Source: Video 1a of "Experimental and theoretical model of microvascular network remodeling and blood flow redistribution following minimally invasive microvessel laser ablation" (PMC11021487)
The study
The authors use a multiphoton laser to cut selected arteries and veins in the skin of living mice carrying a dorsal skinfold window chamber, then image the vessel network and its blood flow for up to 30 days. A computational model of flow in the network accompanies the imaging.

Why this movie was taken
It shows ablation Region 1, where an artery and vein pair was cut, on day 6 after ablation. The mice are αSMA-DsRed/Tie2-GFP double transgenics. Most of the movie is colour bright-field intravital microscopy, with blood appearing red. Toward the end the view switches to the DsRed channel (smooth muscle cells) and then to the GFP channel (TIE-2 positive, endothelial cells); ablation scar can also be autofluorescent green. The brown area marks the ablation. Labels V and A presumably mean vein and artery; the yellow arrowhead points to smaller vessels. Single panel, no printed clock or scale bar; frame interval not stated.

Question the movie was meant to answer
Six days after the cut, in which vessels around the site is blood moving, in which direction, and what do the smooth muscle and endothelial channels show there?

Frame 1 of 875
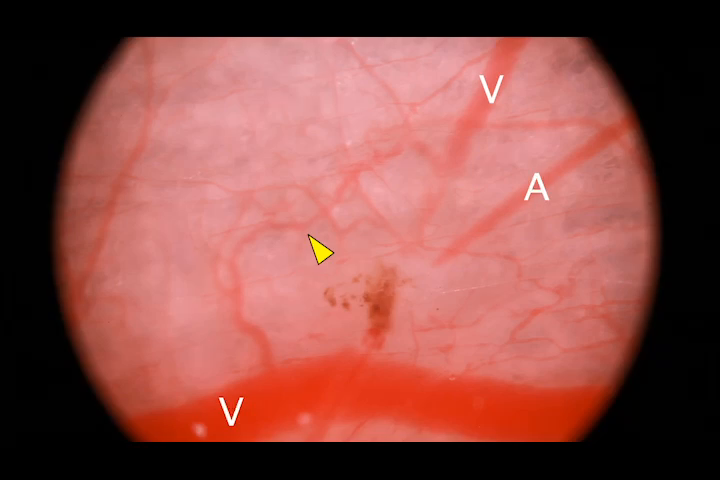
This is the living skin microcirculation of a mouse, where arteries wrapped in contractile smooth muscle feed arterioles and capillaries, and thin-walled veins collect the blood. Haemoglobin absorption makes blood-filled lumens stand out. Normally the paired artery and vein carry most of the local flow, while small interconnecting vessels carry little. Cutting the pair removes that route and changes pressures, so blood must reroute through existing collaterals. In other tissues, raised flow and wall shear make endothelium and smooth muscle widen such vessels over days.

Six days after the cut, the main route still looks interrupted. The labelled artery narrows and fades just short of the pigmented ablation scar, the upstream-lying vein segment fades nearby, and a short blood-filled stub joins the scar to the large vein. No broad vessel bridges the gap. Yet both severed segments remain filled with blood, and a tortuous vessel beside the scar, leading from the small network at the arrowhead, reaches the large vein. It is probably a venous detour around the cut, and its winding course would fit remodelling, though it could predate the injury. A fine, crooked network also lies on the artery's side. Filling alone cannot separate flow from stagnant blood, so moving red cells must reveal which paths work and in which direction.

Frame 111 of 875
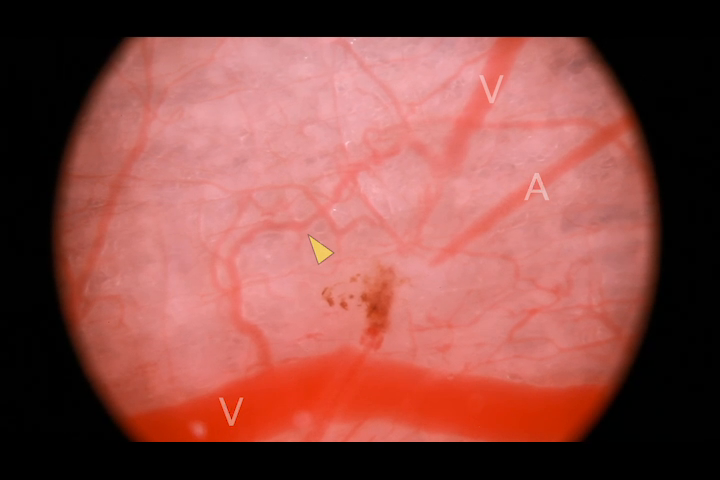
Blood is moving in the cut artery, and it runs toward the cut. Bands of unevenly packed red cells slide steadily along the labelled artery from the edge of the field to its tapered tip, covering about a tenth of its width per frame. Fainter bands in the cut vein run from the periphery to its last side branch. The network itself shows no resolvable remodelling; the crooked vessels stand out more because focus moved onto their plane.

The vein's flow fits ordinary drainage toward the large vein, with only the gap to bypass. It stays broad up to the side branch, then drops to a thin tail toward the scar, and the branch appears to continue through the kinked vessels near the arrowhead into the tortuous vessel that meets the large vein. Blood blocked at the cut probably leaves by this branch.

I would revise my reading of the stub beyond the scar: a narrow vessel lines up with it and crosses the large vein, so it is probably the artery's other cut end. The study's legend calls the flow distal to the cut reversed, which would make the stub the feeding side and the labelled artery the distal segment, filled backwards by collaterals outside the field. Its moving blood needs an exit near the tip, not yet identified.

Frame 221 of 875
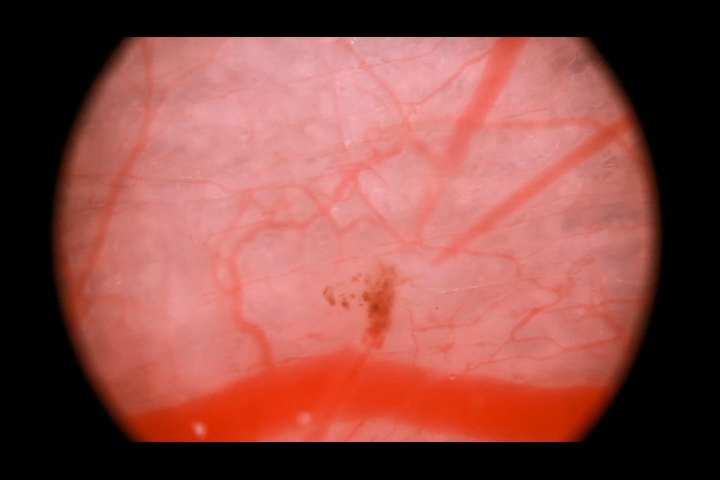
Red cells keep streaming down the cut artery toward its tip, at the same pace as before, so the reversed flow is sustained and the stump has a working outlet. Layout and calibre stay the same, with no filling, emptying or constriction that I can resolve. Fine, straight, nearly parallel vessels beyond the artery become visible as focus shifts, so they are not new sprouts. They are probably capillaries of the thin skin muscle (panniculus carnosus), which in mouse skin run along the muscle fibres.

This plane also shows a narrow vessel passing close to the artery's tapered tip, near the end of the vein's thin tail, and continuing into the crooked network on the artery's side. It can be followed on both sides of the artery, so it more likely crosses at another depth than joins it, although a small branch between them cannot be excluded. The larger tortuous vessel still reaches the large vein, so the proposed venous detour stands; its own red cells are not yet traceable.

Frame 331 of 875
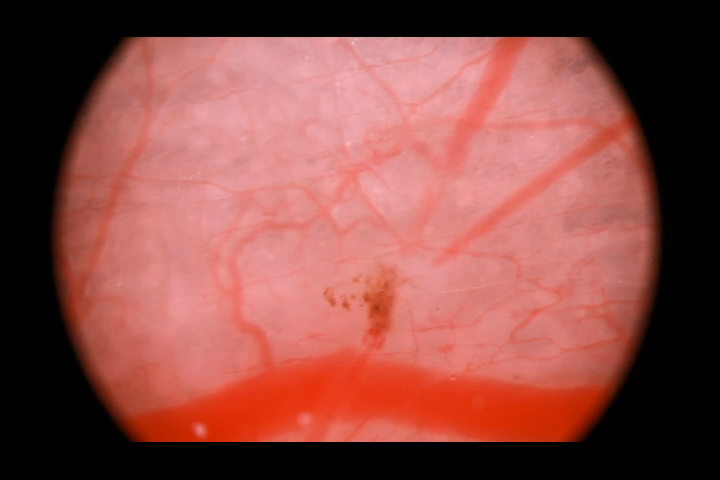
Both cut trunks carry moving blood. Red cells run down the artery to its tip and down the vein to its last side branch, each covering roughly a tenth of its vessel's width per frame without pausing or turning back. The network holds its calibre and filling, and slight differences in the sharpness of the finest vessels are focus drift. No arteriole visibly narrows or reopens, so I see no smooth-muscle vasomotion over this stretch.

This explains why neither trunk has clotted or regressed. The artery is not a stagnant stump but a segment perfused from its far end, and the vein still drains, so both must have side outlets near the cut. The vein's abrupt narrowing beyond its last branch fits: the part with an outlet stays wide and flowing, while the tail shows no directed red-cell movement and has probably shrunk or been sealed by the injury. The scar remains without a visible blood-filled bridge across it. Direction in the tortuous detour is inferred from the vein that feeds it, because its cells are not resolved; at its smaller bore they would move faster than the vein's.

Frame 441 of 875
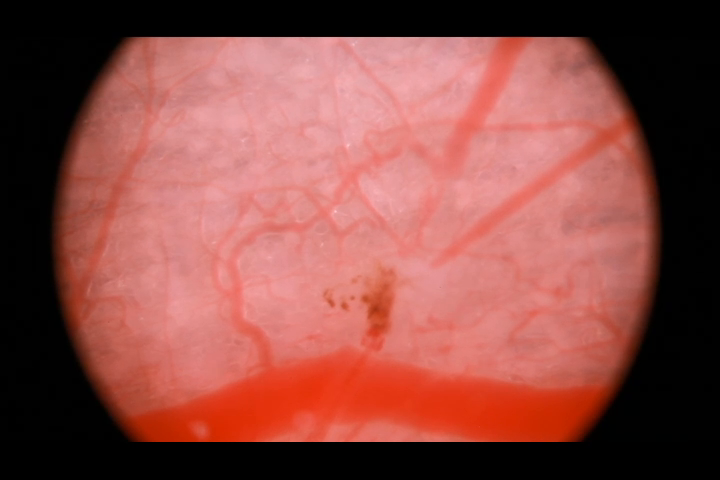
Flow continues toward the cut in both the artery and the vein while the vessels keep their calibre. The visible differences come from refocusing into another tissue layer, which helps separate connections from crossings. The artery's tapered tip is now sharper while the narrow vessel beside it fades, so the two probably lie at different depths. That makes this vessel an unlikely drain for the artery's moving blood, and another outlet must lie at or near the tip.

The venous side gains support. The vein's thin tail appears to meet a slender, straight vessel running back to the kinked network near the arrowhead, so the tail could be a small second outlet, but no directed red-cell movement shows in it. The slender vessel also ends close to the artery's tip and could belong to the artery instead. The tortuous detour is clearer, with a thinner companion vessel looping beside it and apparently joining it before the large vein. Parallel channels would lower resistance around the cut.

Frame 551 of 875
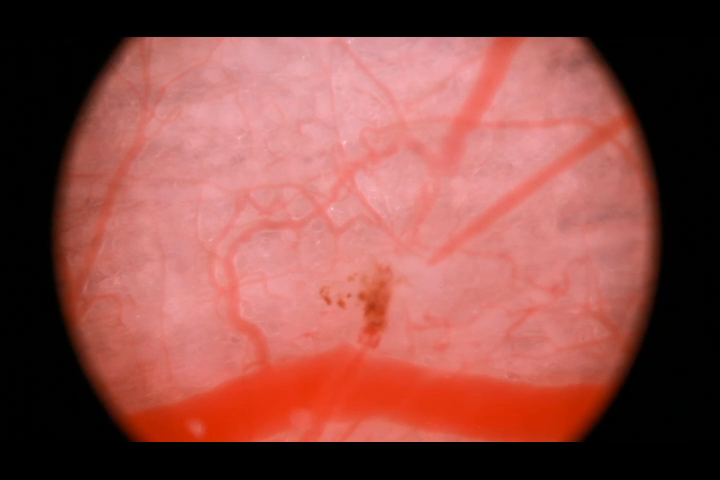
Red cells keep moving down the artery to its tip and down the vein to its side branch. The network holds its layout, calibre and filling, with only small focus and position shifts, so I see no vasomotion or change in perfusion routes.

Because the artery's bands still move close to the tip, most of its outflow must leave there and not only upstream. Upstream branches may take a share. A narrow vessel meets the artery far from its tapered tip, crosses the vein and heads for the kinked network near the arrowhead, while another curves away on the artery's opposite side. They could be branches, or one vessel passing over or under the artery; the darker blood where they meet fits either reading.

The vein's thin tail looks faint where it leaves the broad segment, and no directed movement shows in it, so my suggestion of a second venous outlet is weak. The slender vessel at its far end is better placed to drain the artery's tip, although red-cell direction inside it is not resolved.

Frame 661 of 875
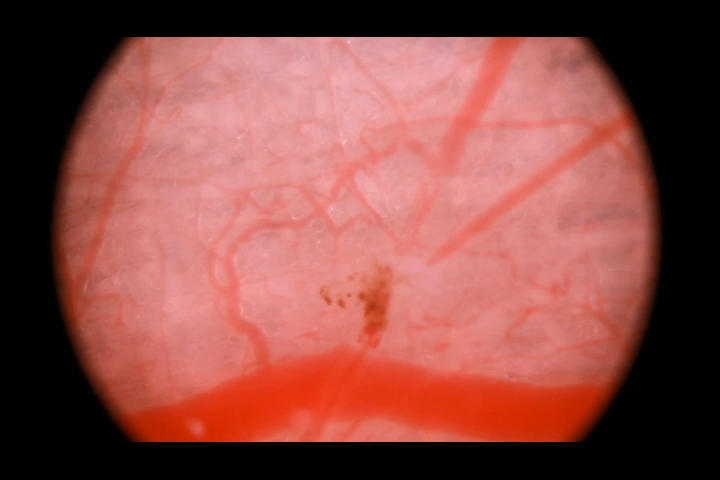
The rerouted circulation runs steadily. Red cells still travel down the artery to its tip and down the vein to its last branch, and in the thin companion vessel beside the detour they move away from the kinked network and into the detour, so that path returns blood to the venous side. No vessel dilates, constricts or empties, and the kinked detour still leads from the vein's last branch to the large vein. This steadiness suggests that rerouting by day 6 is already established, with further wall remodelling too slow to see here.

A slightly sharper view changes one detail. The vein's thin tail now looks like two fine strands lying side by side, so it may not be the single shrunken lumen I described. They could be small vessels running along the old vein's path, or the edges of a partly collapsed vein with little blood in its centre; no directed movement shows along them.

The brown deposit stays fixed, as expected for material held in tissue rather than carried by blood. It could be heat-altered blood or haemosiderin in macrophages, which this view cannot distinguish.

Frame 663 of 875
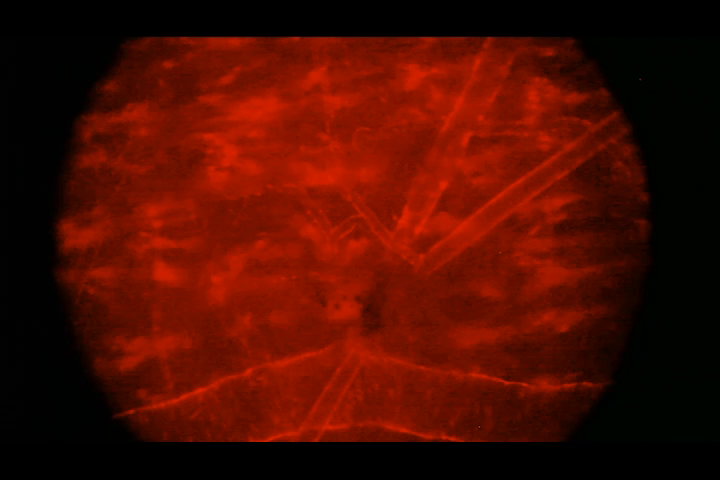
The smooth muscle layer outlasts the cut, and the view, now DsRed, shows which vessels carry it. No tissue changed; the channel did. Both severed trunks keep paired bright edges, where αSMA-positive walls are seen edge-on. Walls continue along the vein's thin tail, tapering toward the artery's tip, so the two strands were more likely the edges of a vein holding little blood than two new vessels.

The slender vessel I treated as a venous outlet has a distinct double-edged coat that runs into the artery's tip. It is better read as an arteriole, and it is the likeliest exit for the blood seen moving down the artery, carrying it toward the kinked network. The tube crossing the large vein is similarly coated, which supports reading it as the artery's other cut segment, probably the feeding side. The tortuous detour shows little signal, which suits a thin-walled venous channel, though depth could also dim it. No muscle-coated bridge spans the scar, whose deposit may itself hide signal. Mural cells alone cannot show flow.

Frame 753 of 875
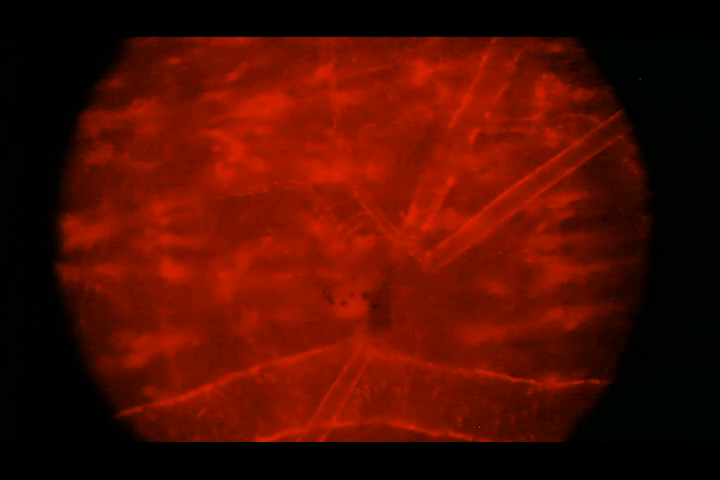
The smooth muscle coats keep their layout and width, so I see no contraction or dilation of the severed artery; changes in sharpness are focus moving between depths. The artery's two walls stay parallel and almost unbroken up to its tip, so six days without its trunk route has not visibly stripped its muscle. The cut vein's coat looks patchier, which would suit sparser venous muscle, but its gaps widen as focus shifts and cannot be read as cell loss.

A slender coated vessel lies between the vein's edge and the artery, well upstream of the cut. It matches the branch I proposed earlier and modestly supports an arteriolar outlet there, though its junction with the artery is not clear.

Short flecks across the large vein are probably individual mural cells seen face-on. A diffuse bright patch beside the dark scar could be αSMA-expressing myofibroblasts, common in healing skin, but similar patches lie elsewhere, so autofluorescence or out-of-focus tissue is equally possible. No coated bridge crosses the scar.

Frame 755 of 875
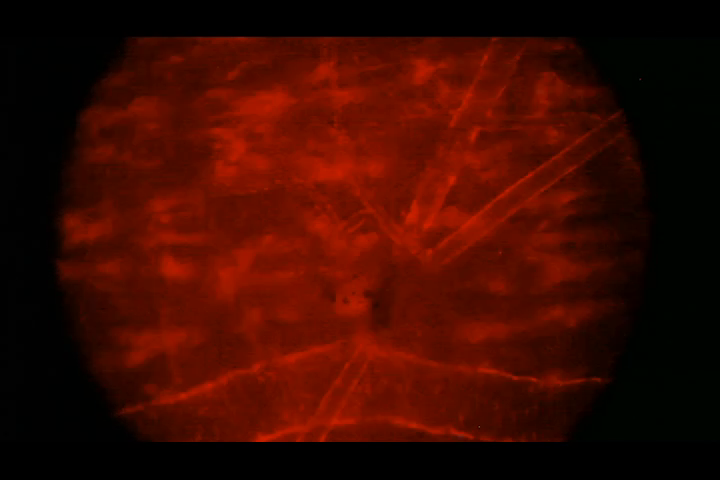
The muscle-coated vessels hold their layout and width, so no contraction, dilation or loss of mural cells occurs here. The DsRed signal drops across the whole tissue at once, in vessel walls and background alike. αSMA-expressing cells could not lose their reporter together over two frames, so this is a change in illumination or the start of the channel switch. The outer stretch of the artery's wall looks fainter only for that reason.

One comparison tempers my last note. The large uncut vein is outlined by nearly continuous αSMA-positive edges, while the cut vein's coat is broken, so sparse venous muscle alone may not explain the gaps. Larger veins usually carry more muscle, and the two may lie at different depths, so injury or low-flow remodelling of the cut vein remains only a possibility. No coated bridge spans the scar, and flow cannot be read from this channel.

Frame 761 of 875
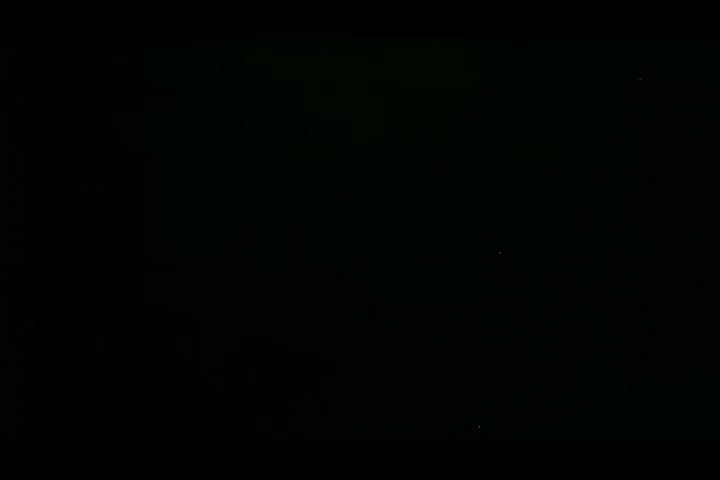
The vessels have almost certainly not changed. The αSMA-DsRed signal vanishes from every vessel wall and the background within two frames, faster than any cell could lose its reporter, so this is the switch toward the GFP channel. It also supports reading the earlier dimming as the start of that switch.

The nearly dark field is not evidence that endothelium is missing. Even after strong brightening only a faint, blocky haze remains, with no vessel outline and no bright scar, probably because the exposure or illumination has not yet caught up.

Tie2-GFP, once readable, would test what the muscle channel could not. Every living vessel, including capillaries and the tortuous detour that carried little αSMA signal, should have an endothelial lining, so GFP could show whether thin-walled channels approach or cross the scar. Reporter strength may differ between vessels, as it does in mouse corneal neovessels, where Tie2-GFP is heterogeneous and brighter at higher wall shear (PMC5567377), so a dim vessel need not lack endothelium. Scar autofluorescence could mimic such a bridge, and endothelium alone would not prove flow.

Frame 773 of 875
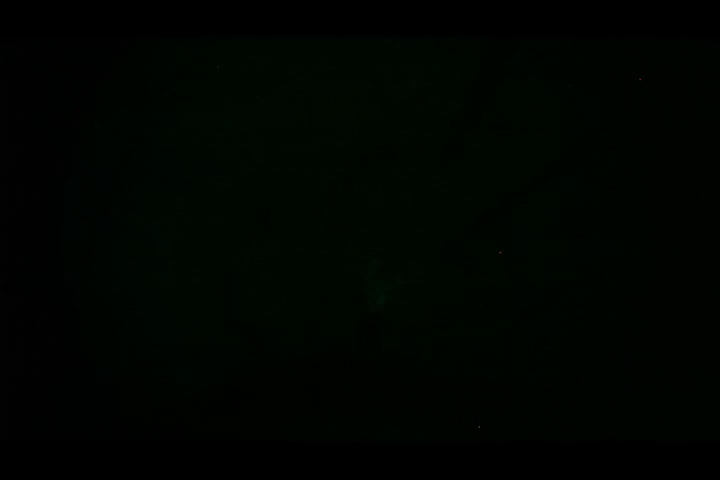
The ablation scar is now the strongest source in the GFP channel, while the vessels stand out as dark, blood-filled channels rather than bright endothelial tubes. Haemoglobin absorbs much of the light used to excite and detect GFP, so blood probably shadows the diffuse tissue glow. The severed artery, the broad cut vein, the winding detour to the large vein and the short stub beyond the scar all show this way, so blood still fills them, though that does not by itself prove flow.

My expectation that GFP would outline every living vessel is not met: at this very low signal, no lining is resolved, which is not evidence that endothelium is absent.

The scar's glow is compact at first, then shows fine projections toward the artery's tip. Sprouting could not occur this fast, and overall brightness is already steady, so focus or the coarse rendering of so dim a picture probably revealed them. Heat-altered protein or pigment is the likeliest source; Tie2-positive endothelium or macrophages remain possible. No vessel-shaped bridge is resolved.

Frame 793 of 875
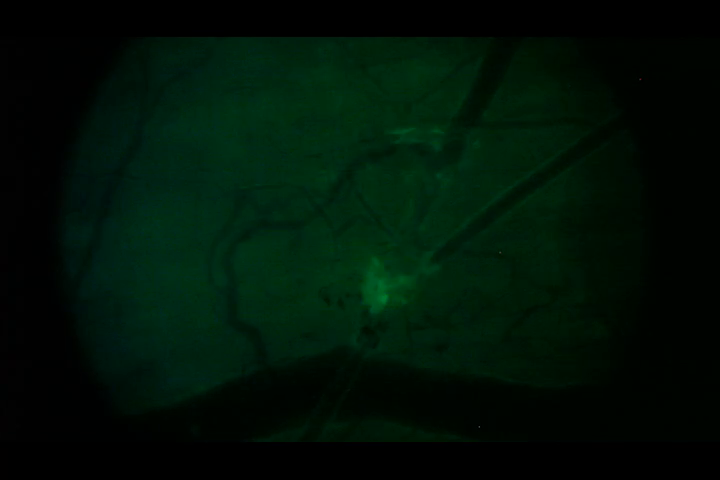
The vessel network has probably not changed; as GFP-channel exposure rises, its walls become readable. Thin bright edges now flank the severed artery and the tube crossing the large vein. They fit a retained Tie2-GFP endothelial lining, although elastic fibres in artery walls can also autofluoresce. Their match supports reading that tube as the artery's other cut segment, probably the feeding one.

The detour and its looping companion remain dark with blood, and the detour runs from the cut vein's last branch to the large vein. Their walls show little signal, so thin endothelium may be lost in the tissue glow. Bright streaks beside that branch could be endothelium seen face-on or connective tissue.

The scar's glow reaches toward the artery's tip, but the adjacent pigment clumps stay dark. I should therefore drop pigment as a likely source: it probably absorbs light, while neighbouring heat-altered matrix or cells glow. The patch is irregular, without paired walls or a blood-filled lumen, so it gives no evidence of a rebuilt vessel.

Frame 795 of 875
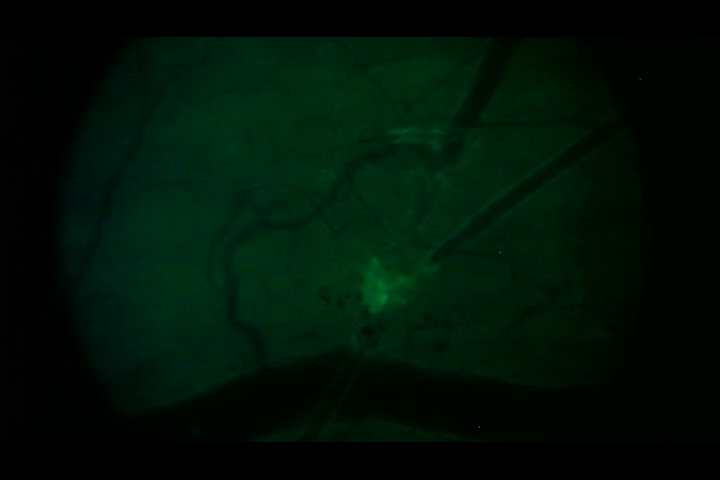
The vessels and scar did not visibly change over these two frames. The severed artery, the winding detour and the large vein keep their blood-filled width, and the scar's glow keeps its outline. Fine vessels sharpen while the detour's looping companion softens, so this is a focus shift rather than new filling.

The sharper plane helps with one question. The narrow vessel beside the artery's tip is now traceable toward the crooked network on that side, and it also continues past the artery toward the end of the vein's tail. That favours a vessel crossing the artery over a branch leaving it, though no depth is measured here.

The artery's blood column ends within a short, forked bright cap. This could be its wall, with Tie2-GFP endothelium, extending past the blood, the junction with the slender arteriole that runs up to it, or scar matrix sealing the end. Only a weaker, irregular haze separates it from the main scar, with no paired walls or lumen, so the artery still shows no rebuilt connection. Two frames are too few to read flow.

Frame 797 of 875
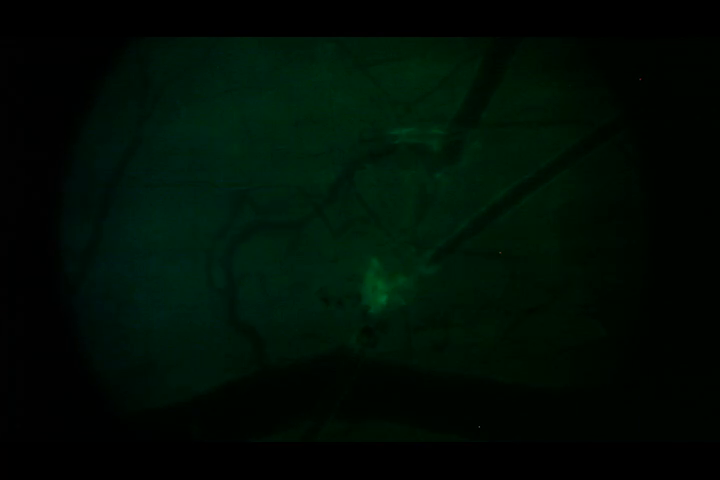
The vessels and scar probably did not change here. GFP-channel light falls together in the scar, vessel walls and surrounding tissue, too fast and too evenly for cells to lose Tie2-GFP, so illumination or exposure dropped. The severed artery, the cut vein and its detour to the large vein keep their blood-filled width, so nothing emptied or constricted.

After brightening, the artery's edges and the forked cap at its tip persist, as does the irregular scar glow without a lumen. The narrow vessel beside the tip is now traceable only a short way, so its crossing of the artery cannot be rechecked in this plane.

The streaks beside the cut vein's branch look like parallel lines, roughly in line with the narrow vessel that runs from the artery across the vein. They could be that arteriole's endothelial wall continuing toward the kinked network, rather than face-on endothelium, though collagen or elastic fibres would look similar.

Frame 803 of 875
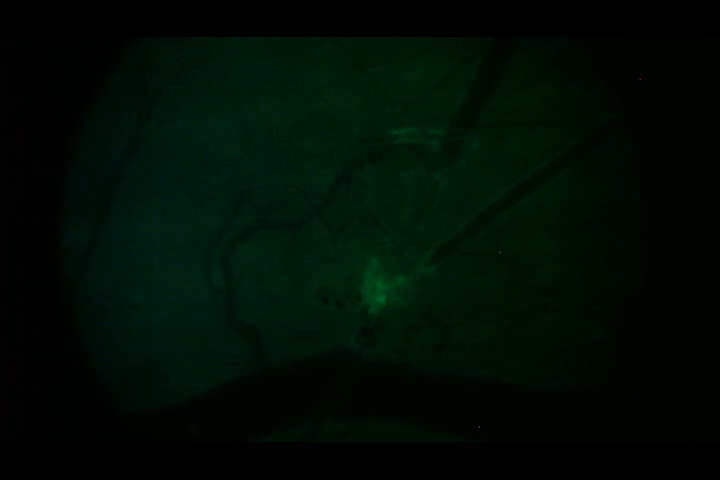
The vessels probably did not remodel or refill here. A shift in focal depth brings the fine collaterals into view, while the artery's bright Tie2-GFP edges soften and its blood column keeps its width.

This plane gives the artery's probable outlet its clearest support in this channel. The slender vessel I read as an arteriole runs as a dark line with faint paired edges from the kinked network almost to the artery's tip, matching the muscle coat that ran into the tip. It could carry onward the blood that moved down the artery in bright field. On the other side, the narrow vessel can again be followed toward the crooked network, so its earlier loss was a focus effect. It nearly lines up with the end of the vein's tail across the artery, and most likely passes the tip without joining it. The slender vessel's lumen is not resolved through the last short stretch at the bright cap.

The scar's glow keeps its irregular outline without a lumen, which still argues against a rebuilt trunk.

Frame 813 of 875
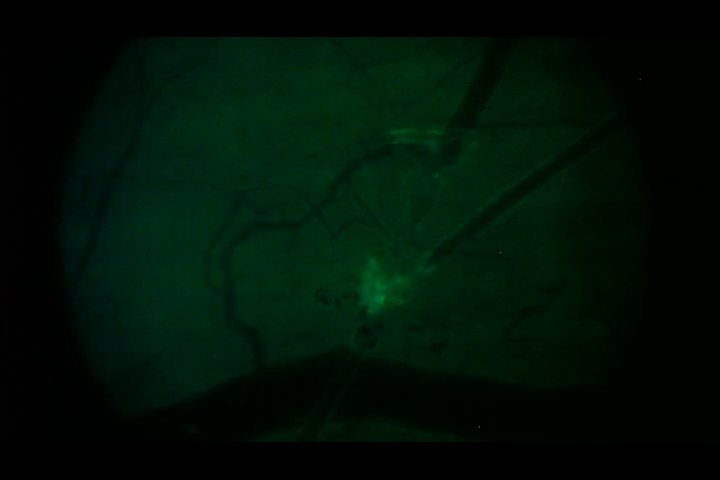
The vessels show no resolvable remodelling, dilation or emptying, but a small focus shift makes the kinked network beside the detour easier to trace. The slender vessel from near the artery's tip appears to meet a zigzag vessel, which passes across the winding detour and continues as a thin vessel away from the scar. One stretch of that vessel has a faint bright edge, which could be Tie2-GFP endothelium or autofluorescent wall.

This refines my earlier account, which ran the venous detour through the kinked vessels: the broad detour and the zigzag vessel are more likely separate channels that cross. The zigzag could be an arteriolar path carrying blood from the stump, while the detour drains the cut vein. The slender vessel also reaches the detour near its upper bend; a true junction there would be an artery-to-vein shunt, but overlap at different depths is equally possible.

The scar's glow still contains no lumen, and flow remains unread.

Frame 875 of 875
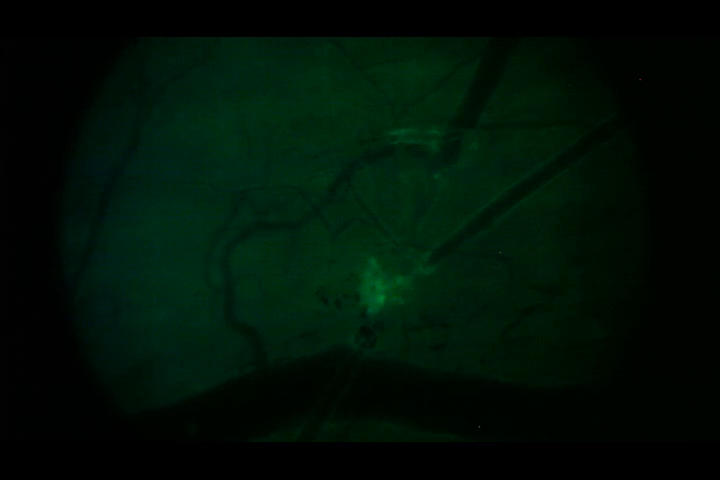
Blood still moves down the cut artery toward its tip at the end: faint brightness patterns inside its dark lumen drift that way at about their bright-field pace. The vessels hold their layout and blood-filled width, with no visible contraction, emptying or new connection; fine vessels come and go only with focus. The slender vessel from the zigzag is now a darker, more continuous blood column with paired edges reaching the artery's tip, while the narrow vessel on the other side passes the artery and leads to the crooked network. The slender arteriole is therefore the best candidate for the artery's outlet, though its lumen is lost in the bright cap and its own red cells are not resolved.

The scar's glow keeps its irregular shape without a lumen, so by day 6 neither trunk shows a rebuilt path through it. The likeliest arrangement is that collaterals outside the field fill the labelled artery backwards, the slender arteriole passes this blood to the kinked network, and the winding detour drains the cut vein. Retained muscle coats and probable endothelial edges suggest that the artery's wall survives, ready to be reconnected to its feeding segment across the scar.

